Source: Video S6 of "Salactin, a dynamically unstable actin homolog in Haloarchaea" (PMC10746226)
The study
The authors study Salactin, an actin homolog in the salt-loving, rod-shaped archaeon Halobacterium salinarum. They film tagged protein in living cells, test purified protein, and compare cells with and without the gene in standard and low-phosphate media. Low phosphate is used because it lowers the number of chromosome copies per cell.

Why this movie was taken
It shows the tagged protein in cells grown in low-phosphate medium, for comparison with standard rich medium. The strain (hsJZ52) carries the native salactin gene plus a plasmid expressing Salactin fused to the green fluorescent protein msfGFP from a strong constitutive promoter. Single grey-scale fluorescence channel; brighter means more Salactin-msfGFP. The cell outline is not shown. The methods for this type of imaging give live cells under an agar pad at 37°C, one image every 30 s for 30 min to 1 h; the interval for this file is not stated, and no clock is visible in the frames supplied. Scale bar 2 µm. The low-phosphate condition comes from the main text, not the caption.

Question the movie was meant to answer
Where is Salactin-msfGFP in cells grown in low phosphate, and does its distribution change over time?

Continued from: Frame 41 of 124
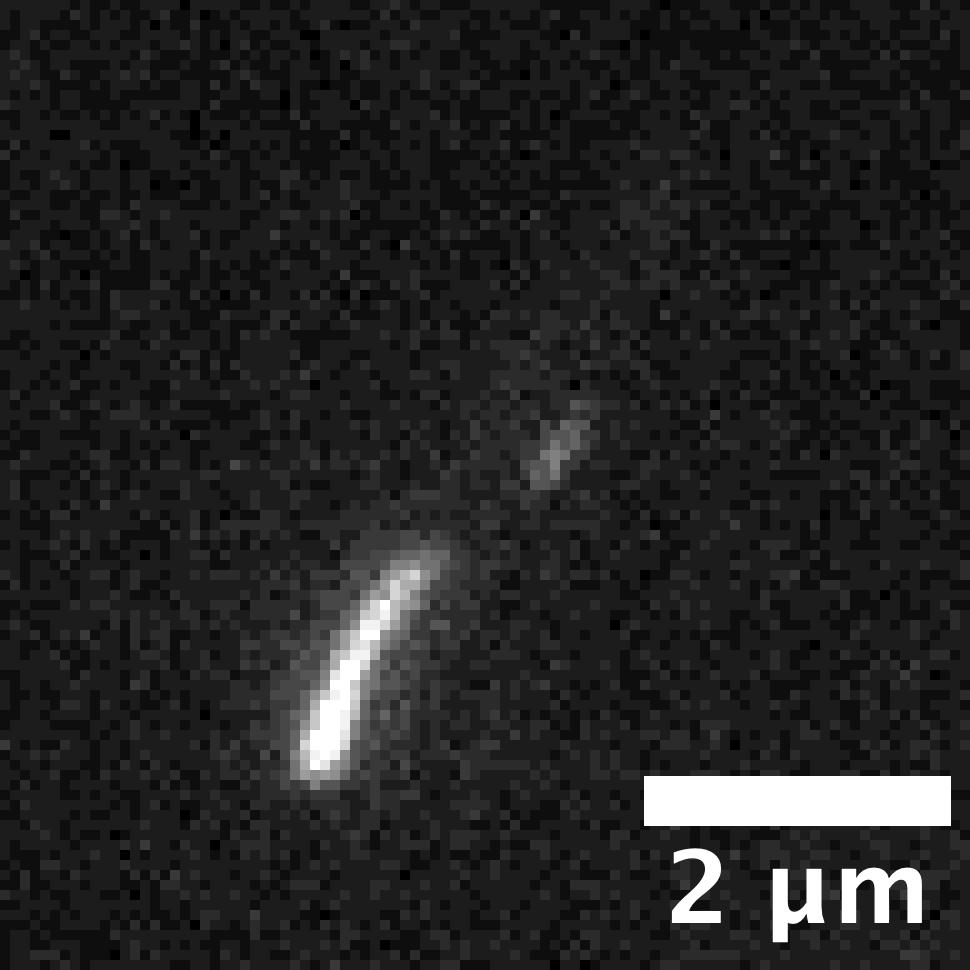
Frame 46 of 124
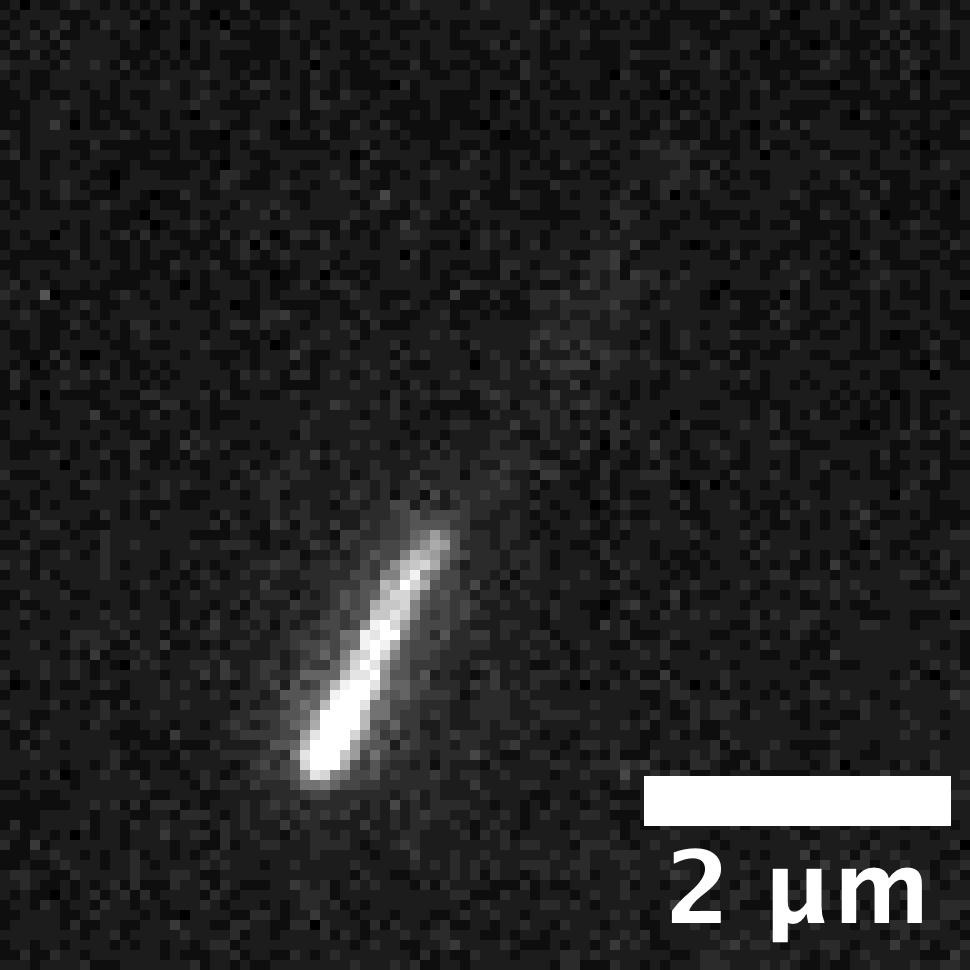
Salactin's loose remnant probably completes its disassembly here, leaving one polymer in the cell. It first reverses again, moving about 0.45 µm back toward its former pole in one step, as a freely diffusing filament would. It then vanishes in the next step and does not return over the following three frames. A weak, broad haze of Salactin persists along the cell body toward the vacated pole, consistent with released or unassembled subunits. A fragment this dim could also have left focus, but its continued absence favours breakdown. No new filament nucleates at that pole, so free subunits alone may not be enough to start one quickly.

The opposite bundle stays anchored at its outer end and keeps growing at its earlier pace. It also straightens, losing most of its inner bend, but its length along the curve still rises from about 1.6 to 1.8 µm, so straightening does not account for the advance of its tip. Its poleward half is thicker and brighter than its tapering inner half, probably because more filaments overlap near the pole.

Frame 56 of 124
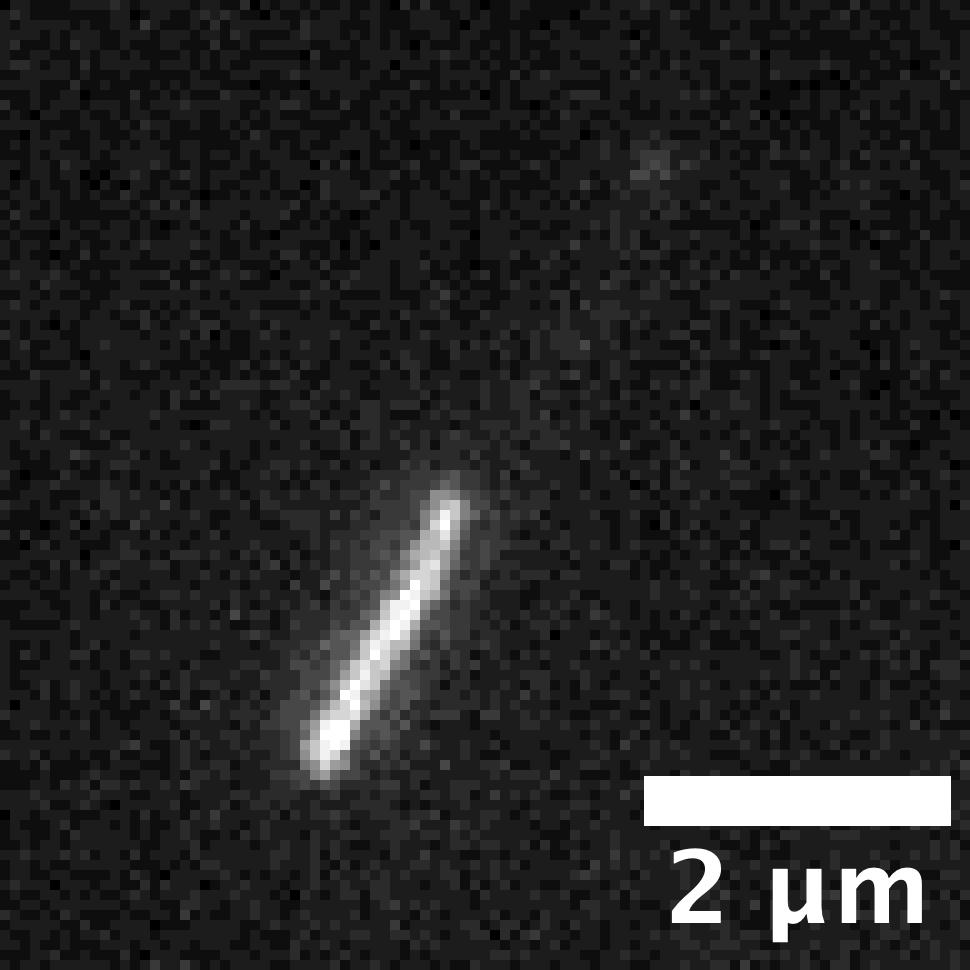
Salactin at the anchored pole probably loses one of two overlapping filaments. The thick poleward half first widens into a wedge, as though a shorter filament were splaying from the longer one. Within one frame step, about midway through these frames, most of this extra thickness disappears, leaving a thin, fairly uniform bundle with its outer anchor and inner tip intact. Diffuse Salactin between the tip and the vacated pole rises in the same step, as expected if subunits are released. This supports the earlier guess of polar overlap and independent switching between neighbours. Sliding of the short filament along its partner is possible, but the surviving bundle does not brighten to match.

The survivor keeps elongating through the loss: its inner tip advances about 0.25 µm in total, at much the same pace before and after, reaching roughly 2 µm while still flexing. Loss of a partner therefore neither stops it nor clearly speeds it up.

At the vacated pole, a faint Salactin spot appears and stays in place over several frames, unlike the roaming remnant. It is probably a new polymer nucleating at that pole, perhaps from recycled subunits, though a small cluster that does not grow would look alike.

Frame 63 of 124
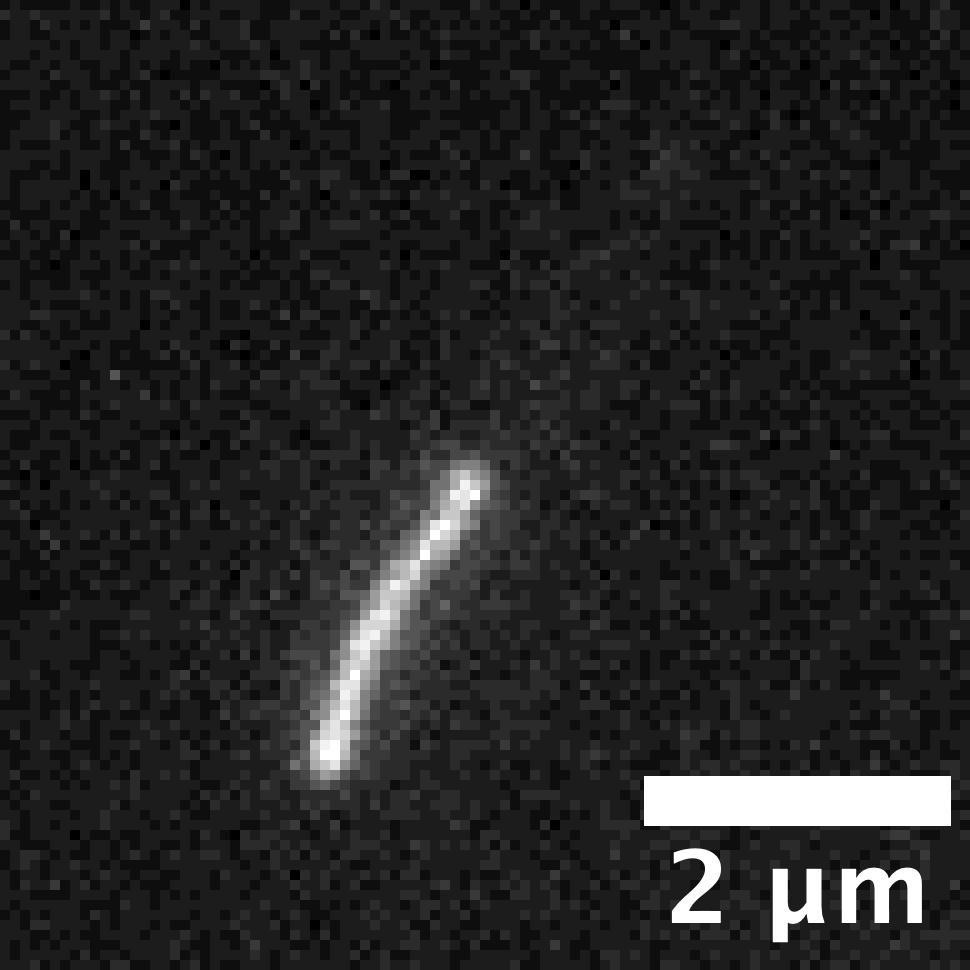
Salactin's anchored bundle persists without collapsing and keeps growing steadily. The inner tip moves about 0.2 µm farther in while the outer end stays nearly fixed, giving a length of about 2.25 µm along the curve. That is roughly 0.03 µm per frame, much as before, so steady subunit addition fits best, though tilt in depth may contribute at this scale.

The bundle also changes shape: it straightens, then bows the opposite way over the last few frames, its inner part turning roughly 20° relative to its polar part. The smooth curve, with no break, shows one continuous flexible polymer. Thermal bending is the simplest guess; a long filament pressed against the narrow cell's envelope could also hold a bow like this, but the outline is not visible.

At the vacated pole, the faint Salactin spot flickers, nearly disappears and returns weakly without elongating. This weakens the earlier suggestion that a new filament was nucleating there; a small, unstable cluster or repeated failed nucleation fits better. Diffuse Salactin remains along the cell body, so subunits are probably available but no second polymer becomes established.

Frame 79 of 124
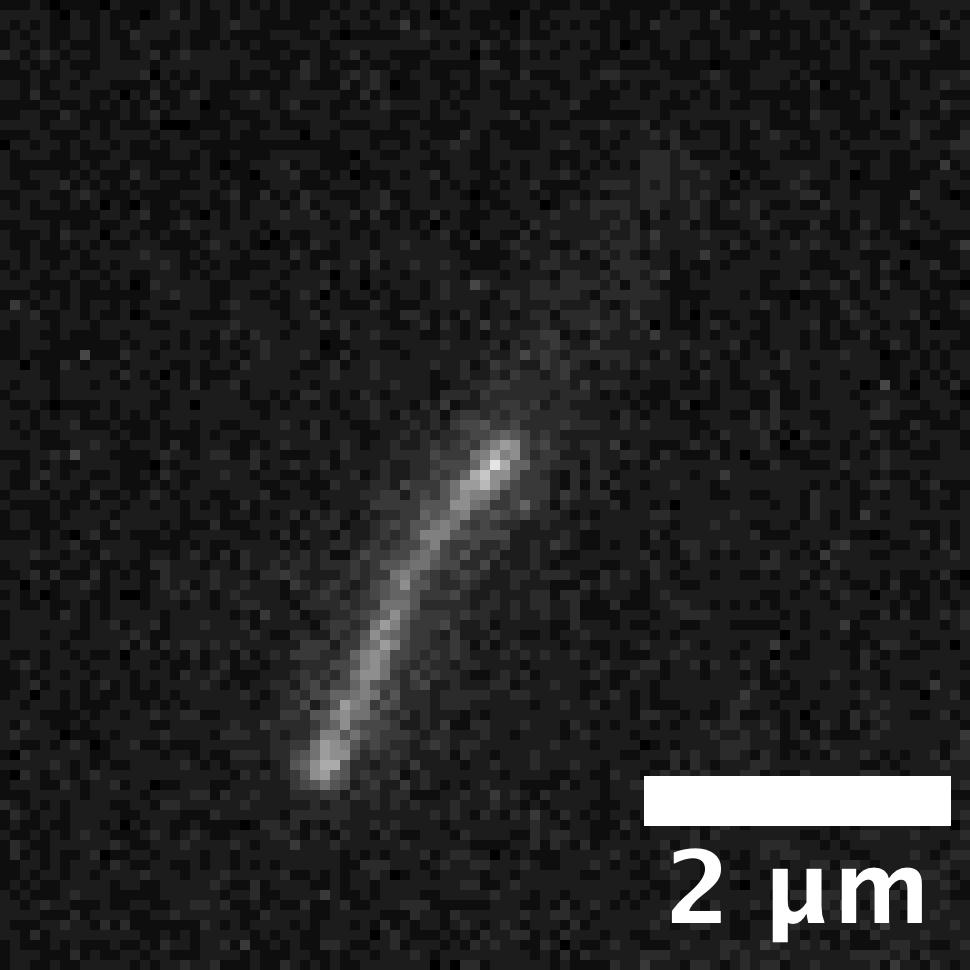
Salactin in the anchored bundle probably loses one of two filaments lying side by side along nearly its whole length. The bundle first stays bright while flexing, and its growth slows to about a third of its earlier rate, reaching only about 2.4 µm. Then, within a single frame step, its shaft dims by roughly 40% but remains continuous and sharp. Diffuse Salactin rises in the same step from the inner tip toward the vacated pole, as expected if released subunits spread through the cytoplasm; loss of focus or bleaching would not readily explain that rise. If so, the survivor of the earlier polar loss still contained more than one filament.

The remaining polymer spans about 2.6 µm, with the inner tip about 0.1 µm farther in and the outer end slightly farther poleward. Subunit addition, straightening in depth or partners sliding apart could contribute. The inner tip stays brighter than the shaft, perhaps marking a leftover overlap or a flatter segment. At the vacated pole, the faint Salactin spot shows once more and fades without becoming a filament.

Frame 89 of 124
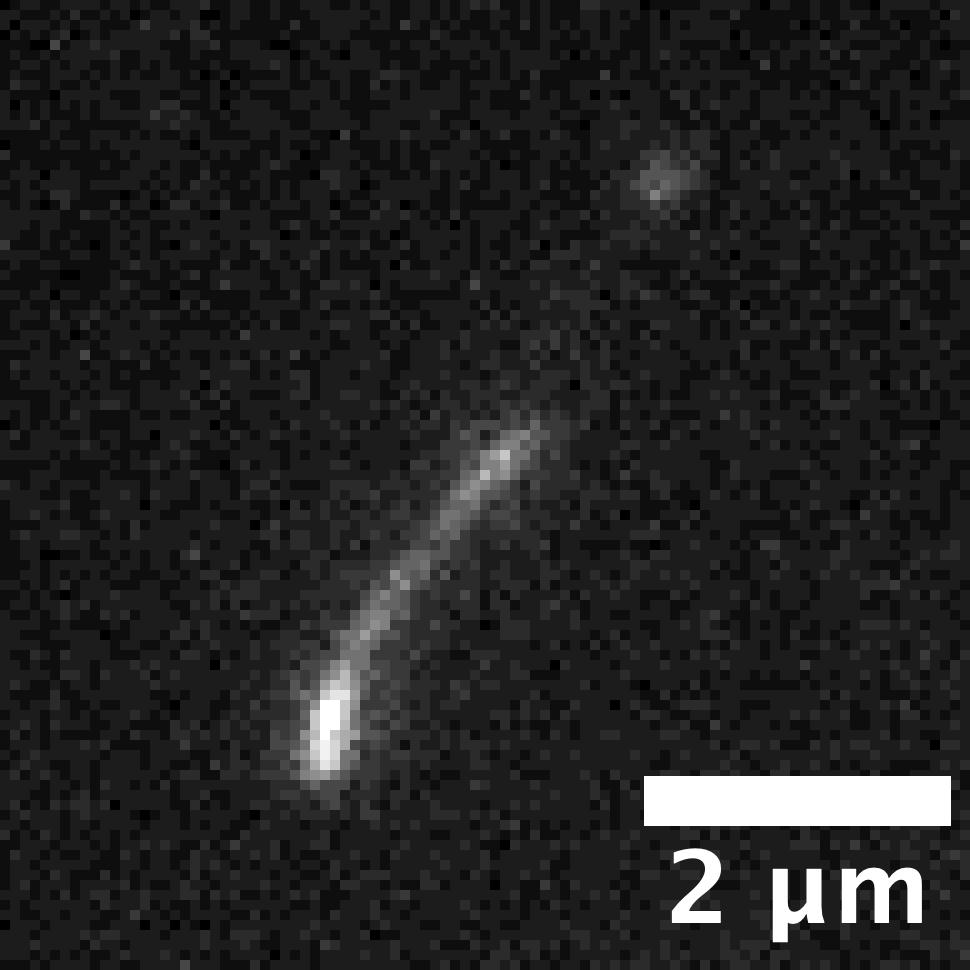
Salactin is probably reassembling at both poles from subunits released in the previous loss. At the anchored pole, an intense segment appears within two frames at the long filament's outer end. It holds near 0.5 µm, then reaches about 0.7 µm as its inner edge advances. A new filament nucleating at the pole beside the old one and growing inward would explain this. Sliding or folding of existing polymer is possible, but the shaft stays continuous and dims too little to be an obvious source.

At the vacated pole, the Salactin spot brightens over the first few frames and persists in place without elongating. This revises the picture of repeated failed nucleation: a stable seed or small cluster now seems established. The haze between the poles stays raised for several frames after both structures appear and then thins, as expected if free subunits are used up.

The long filament keeps flexing, its inner part swinging to and fro. Its tip ends only about 0.1 µm farther in, so growth is slow at most.

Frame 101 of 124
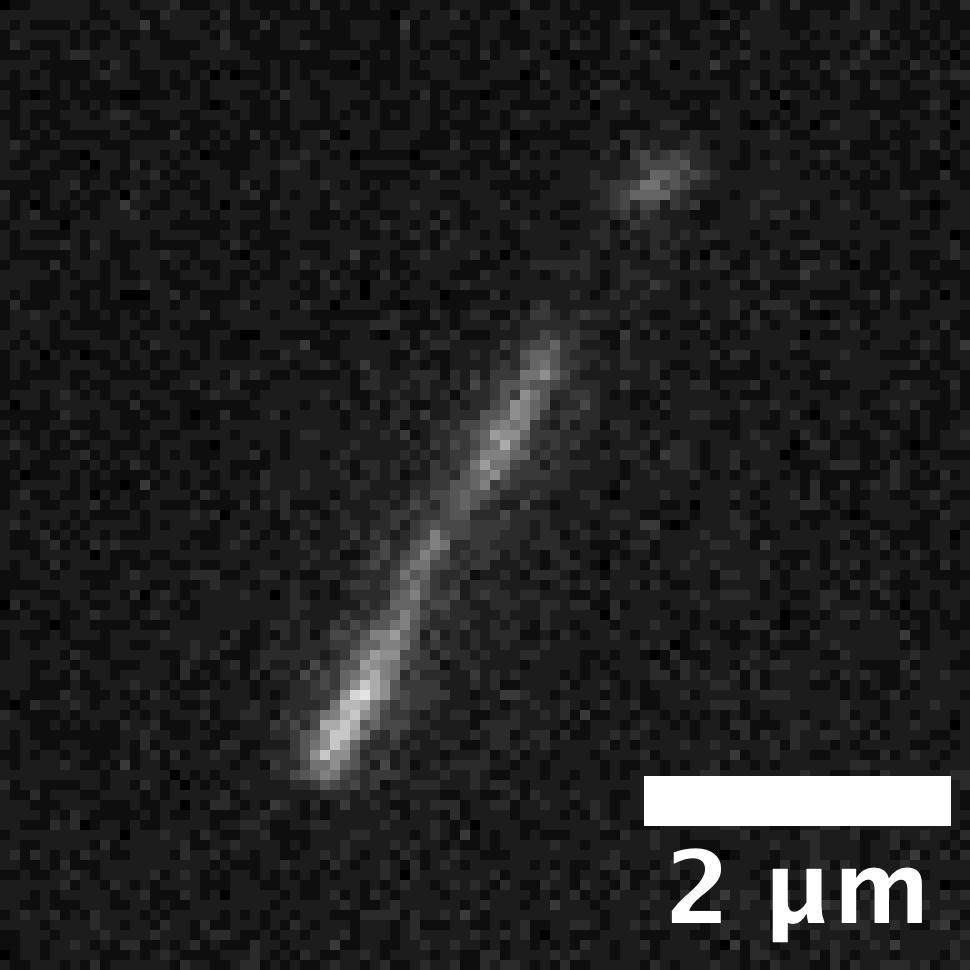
Salactin in the long filament is probably growing again at its inner end. The outer end stays at the pole while the tip advances in most steps, taking the filament from about 2.8 to 3.2 µm, again near 0.03 µm per frame. Straightening adds little, because the final shape is still slightly S-curved. The brighter inner patch keeps its poleward edge in place while the tip extends past it. If that patch marks the polymer, subunits are being added at the tip rather than the filament sliding inward.

The polar segment dims abruptly early on, then lengthens to roughly 1 µm and swings toward the cell's long axis. A second filament growing inward, or a tilted one flattening into focus, would explain the lengthening; partial disassembly could explain the dimming.

At the opposite pole, the Salactin spot roughly triples in brightness within one frame step, stays bright for six frames, then drops in one step to about its former level as a faint streak about 0.5 µm long. A rise that sudden is hard to explain by gradual subunit addition, so a short filament tipping end-on and then flat again is likely; abrupt subunit loss could still explain the drop, though the haze rises little if at all. Some Salactin stays at that pole throughout, consistent with a lasting seed. Neither pole's structure collapses completely.

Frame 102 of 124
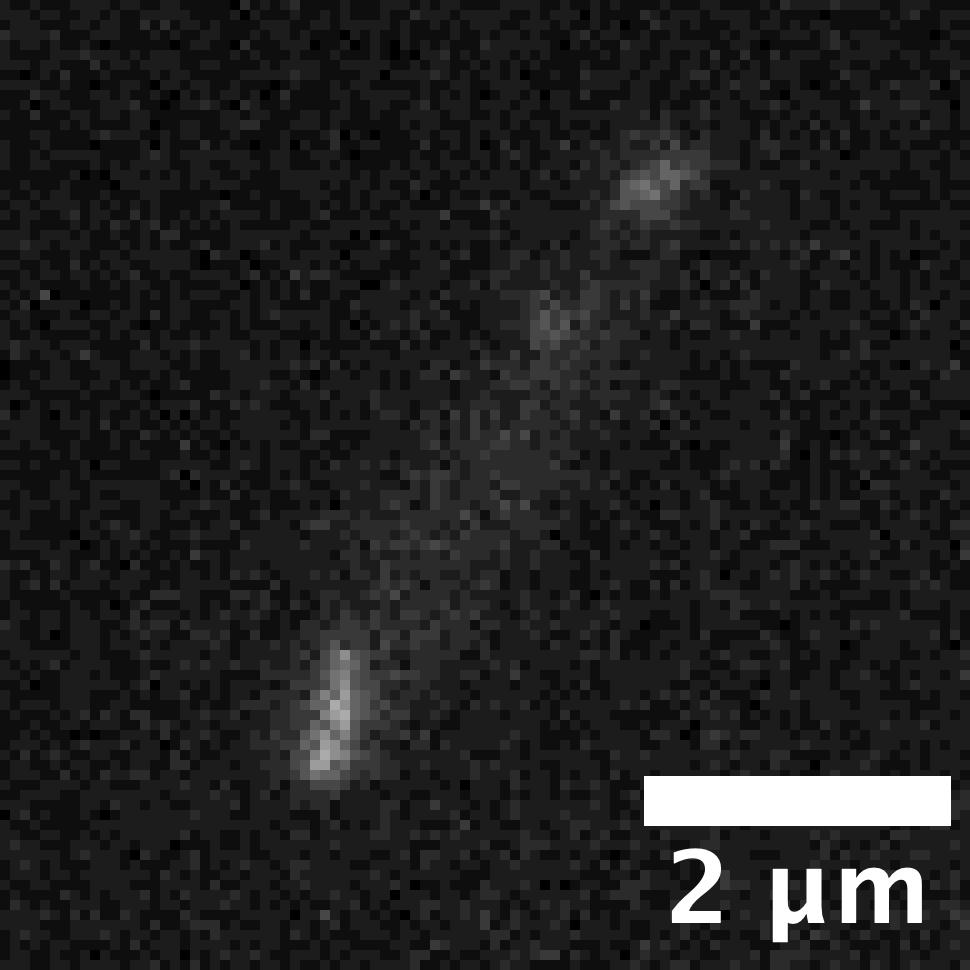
Salactin's long filament collapses here, the clearest case of dynamic instability in the movie. After many frames of slow growth to about 3.2 µm, its shaft disappears within one frame step, while diffuse Salactin rises from pole to pole, as expected if subunits are released. Both polar structures remain in view, so loss of focus is unlikely. The continuous haze also supports one cell with a shared cytoplasm.

A segment about 0.8 µm long survives at the anchored pole, dimmer and turned roughly 15–20° away from the old filament's path. This supports the earlier idea of a separate second filament there: it lost its overlapping partner and now swings freely. A stub of the long filament that stopped shrinking is also possible.

A faint spot lies near the vanished tip, perhaps a leftover fragment, so tip-first shrinkage and severing cannot be separated. The opposite polar streak persists, perhaps slightly brighter, but has not clearly captured the released protein.

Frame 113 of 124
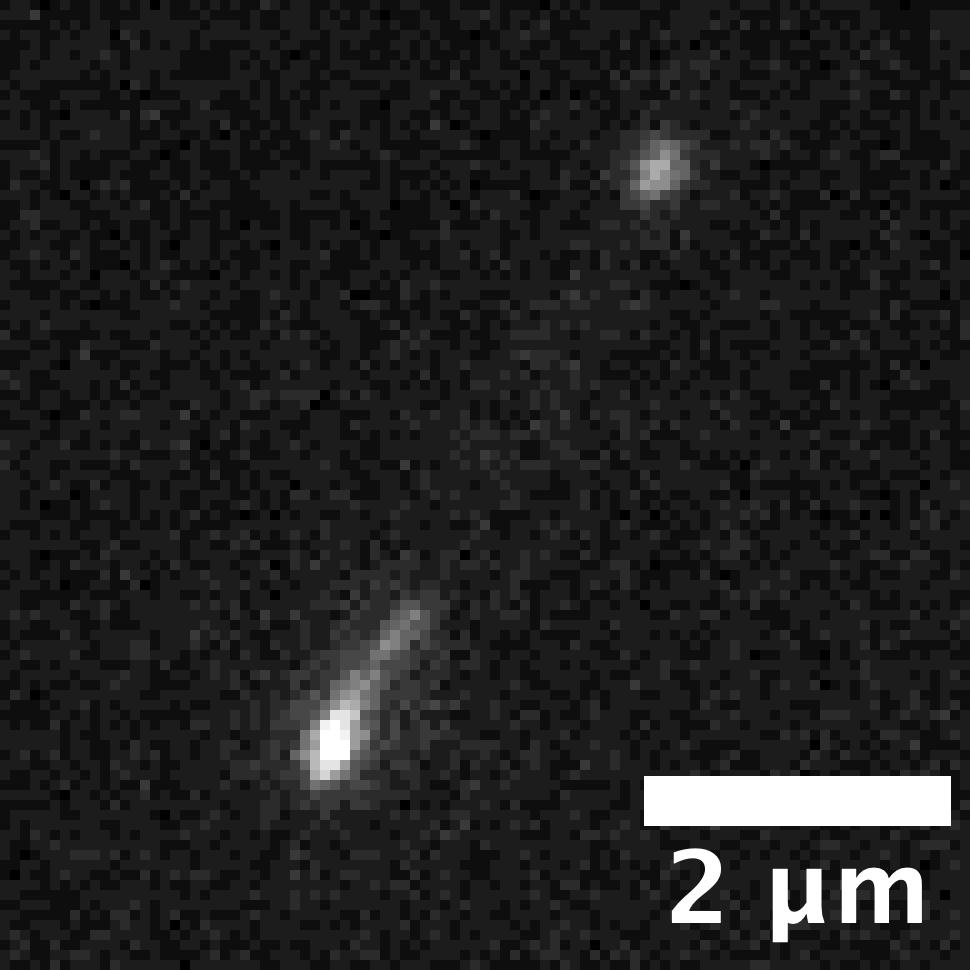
Salactin now reassembles at both poles after the collapse, probably reusing released subunits. The diffuse Salactin between the poles thins within a few frames as both polar structures gain signal. The surviving segment's outer end stays anchored while its inner tip advances in small steps, taking it from about 0.9 to 1.3 µm. Subunit addition fits this best, although flattening into focus could contribute. It also swings back toward the cell's long axis, its inner part turning most.

At the same pole, a bright spot forms beside the filament's outer end, flickers, then extends to about 0.5 µm. This repeats what followed the earlier side-by-side loss, so a second overlapping filament nucleating there is likely; sliding or folding is less so, because the thin filament keeps growing.

The opposite streak brightens, becomes a compact spot, then dims without elongating. It probably captured some protein at first, though tipping end-on would also brighten it. The faint leftover near the vanished tip disappears early, consistent with disassembly or drift out of focus.

